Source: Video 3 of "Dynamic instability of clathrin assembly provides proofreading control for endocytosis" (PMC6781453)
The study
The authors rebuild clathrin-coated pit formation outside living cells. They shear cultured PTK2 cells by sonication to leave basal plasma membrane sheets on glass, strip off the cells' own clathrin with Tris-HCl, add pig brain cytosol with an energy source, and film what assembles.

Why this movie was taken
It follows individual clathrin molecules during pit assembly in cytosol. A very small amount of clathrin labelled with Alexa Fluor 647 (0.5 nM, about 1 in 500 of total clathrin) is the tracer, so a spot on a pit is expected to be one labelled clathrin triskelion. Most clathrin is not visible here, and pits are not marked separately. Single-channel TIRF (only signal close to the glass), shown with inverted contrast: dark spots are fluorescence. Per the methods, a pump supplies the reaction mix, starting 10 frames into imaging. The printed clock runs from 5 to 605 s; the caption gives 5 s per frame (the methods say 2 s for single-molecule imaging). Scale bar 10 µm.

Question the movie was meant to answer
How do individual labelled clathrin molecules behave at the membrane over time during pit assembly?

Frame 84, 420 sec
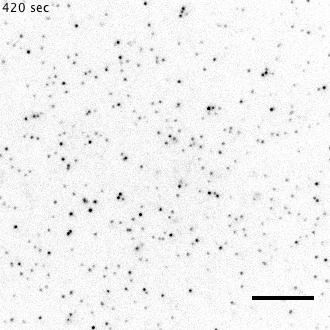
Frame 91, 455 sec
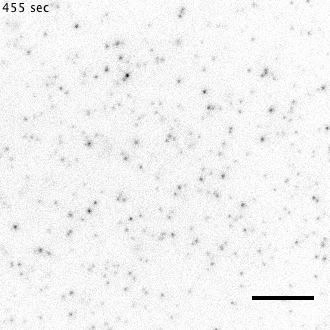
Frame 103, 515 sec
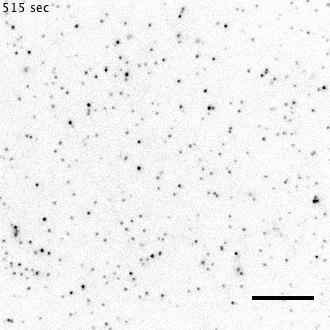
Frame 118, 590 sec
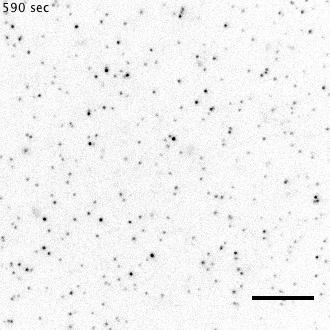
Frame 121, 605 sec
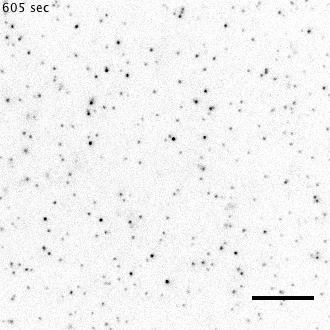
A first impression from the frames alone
The membrane loses its ability to capture clathrin firmly while brief contacts continue. From the notes' tracking: about two thirds of strong arrivals at 145-210 s still show signal after 30 s, but only about a quarter at 470-545 s. Stable dockings drop about sixfold while brief contacts keep a similar rate. Inference: this looks more like a loss of firm capture sites over a constant background of failed contacts than a general weakening of binding. Closed or complete lattices, exhausted adaptor or PI(4,5)P2 sites, falling ATP, or more active uncoating could each do this. Established: Hsc70 and auxilin drive clathrin exchange at coated pits in cells. Two cautions: the late window begins just after the focus loss at 455 s, so a changed focus could shorten apparent stays; and late arrivals may include more nonspecific particles.

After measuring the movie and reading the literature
Late-arriving clathrin molecules more often fail to stay
In this one recording, 105 of 152 bright clathrin molecules that landed early in pit formation were still there after half a minute, but only 27 of 82 that landed late, probably because most new pits had already started and existing ones were filling up.

What cannot be tested comes first: this is one membrane sheet, with no second single-molecule recording and no perturbation movie, so repeatability and cause are open.

Seen: of bright clathrin molecules landing at 145-210 s, 105 of 152 were still present 30 s later; at 470-545 s, 27 of 82. A two-class fit puts the stable fraction at 0.80 falling to 0.44. Firm dockings fall 4.4-fold, 6.5-fold for the brightest, while brief contacts stay at 3.4-5.1 per frame. The trend exists before the focus loss at 455 s (n=495), and resident spots recover brightness and sharpness immediately. Planted early spots kept their retention in the crowded late background, and a link-free measure fell from 74% to 27%. All four quadrants go down, one only weakly.

The change lies mainly in the first seconds. Loss after one frame rises from 27/152 to 52/110, whereas molecules bound for two to four minutes leave at 2.3% per frame both mid-run and late. Against a clean separation, those bound for one to two minutes leave slightly faster late (p = 0.053).

Video 4 is this same recording with the pits marked. It changes the meaning of the finding. Through 465 s the decline in firm docking is confined to landings away from visible pits: 4.07 falling to 0.44 per frame, as new pits fall from 35.6 to about 2 per frame. Firm docking on visible pits does not fall until after 470 s. Only then does on-pit retention drop, from 128/248 to 18/54, and that step coincides with the focus event. Recent growth of the pit did not predict retention independently of time, and pit age did not matter. An apparent growth effect was colour leakage.

Inferred, about 55% likely: open growth sites run out, first because nucleation ends and later, less certainly, because pits fill. More nonspecific contacts, or uncoating restricted to fresh triskelia, could contribute. The first reader's constant background of brief contacts and declining firm capture is supported as description; a membrane-wide loss of capture is not shown.

The source paper reports stable and dynamic clathrin, a 13 s half-time, Hsc70 dependence and saturating assembly, pooling arrival times. Its Fig S2 includes stable arrivals at about 540 and 760 s, so late capture is rarer here, not absent. Among papers opened, none gives retention by arrival time. With nucleation and growth saturating, a fall in firm docking is expected, so this is a modest addition.

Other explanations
1. Stronger uncoating, or change in energy, adaptor or PI(4,5)P2 (about 0.2). FOR: late on-pit drop; residents aged 13-24 frames lose somewhat more late (22/598 v 46/2104, p = 0.053). AGAINST: residents aged 25-48 frames unchanged (19/841 late v 54/2314 mid, p = 1); early comparison for that age is empty in practice (0/25). Older residents are survivors, so uncoating confined to new or edge triskelia is not excluded.
2. More nonspecific or chance-overlap contacts late (about 0.2). FOR: late off-pit arrivals are mostly brief (6/25 retained); about 35% of random positions overlap pit signal late; arrival amplitude falls 89 to 68. AGAINST: total brief rate does not rise, while firm dockings fall in absolute number.
3. Focus event (under 0.05 as the whole cause). AGAINST: decline precedes it and focus recovers. But the on-pit drop coincides with it (128/248 at 215-450 s v 18/54 at 470-550 s, p = 0.016), so for that component it stays open.
4. Crowding or mislinking: rejected by planting and link-free tests.
5. Bleaching: Fig S3A shows steps spread over hundreds of seconds, so it may contribute to slow resident loss, but it should not depend on arrival time.
6. Dimmer late arrivals: partial. Amplitude 50-90: 46/77 to 20/65; >=90: 59/75 to 8/20.

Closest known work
Nearest: PMC6781453 (opened; the source). Same recording and same two populations; it pools arrival times. What is left as new is only the fall in retained fraction with arrival time (105/152 to 27/82) in one movie.
PMC12146748 (opened, passages): GAK-Hsc70 promotes clathrin turnover at nascent pits in cells; no retention of single triskelia by arrival time in the passages read.
PMC6279376 (opened, passages): FRAP shows fast exchange at clathrin structures, slowed by light-chain mutation; not resolved by arrival time.
PMC6977972 and PMC12139753 (abstract openings only): yeast single-molecule residence times; simulation of flat-lattice assembly.
Seven searches found no arrival-time dependence of capture in the titles and openings seen.

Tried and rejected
A first on-pit/growing split suggested growing pits hold 0.6-0.8 of arrivals at all times. Rejected: Video 4's green jumps about 14 grey levels with a tracer event and drops about 7 when one leaves, i.e. colour leakage. Redone with green before landing only, the effect weakened. Also rejected: my first reading that pits filling up explains the whole decline (on-pit firm docking does not fall before 470 s); focus as sole cause; drift (at most 0.3 px over 10 frames); crowding; amplitude as full explanation; Video 4 as a replicate; a general sixfold loss.

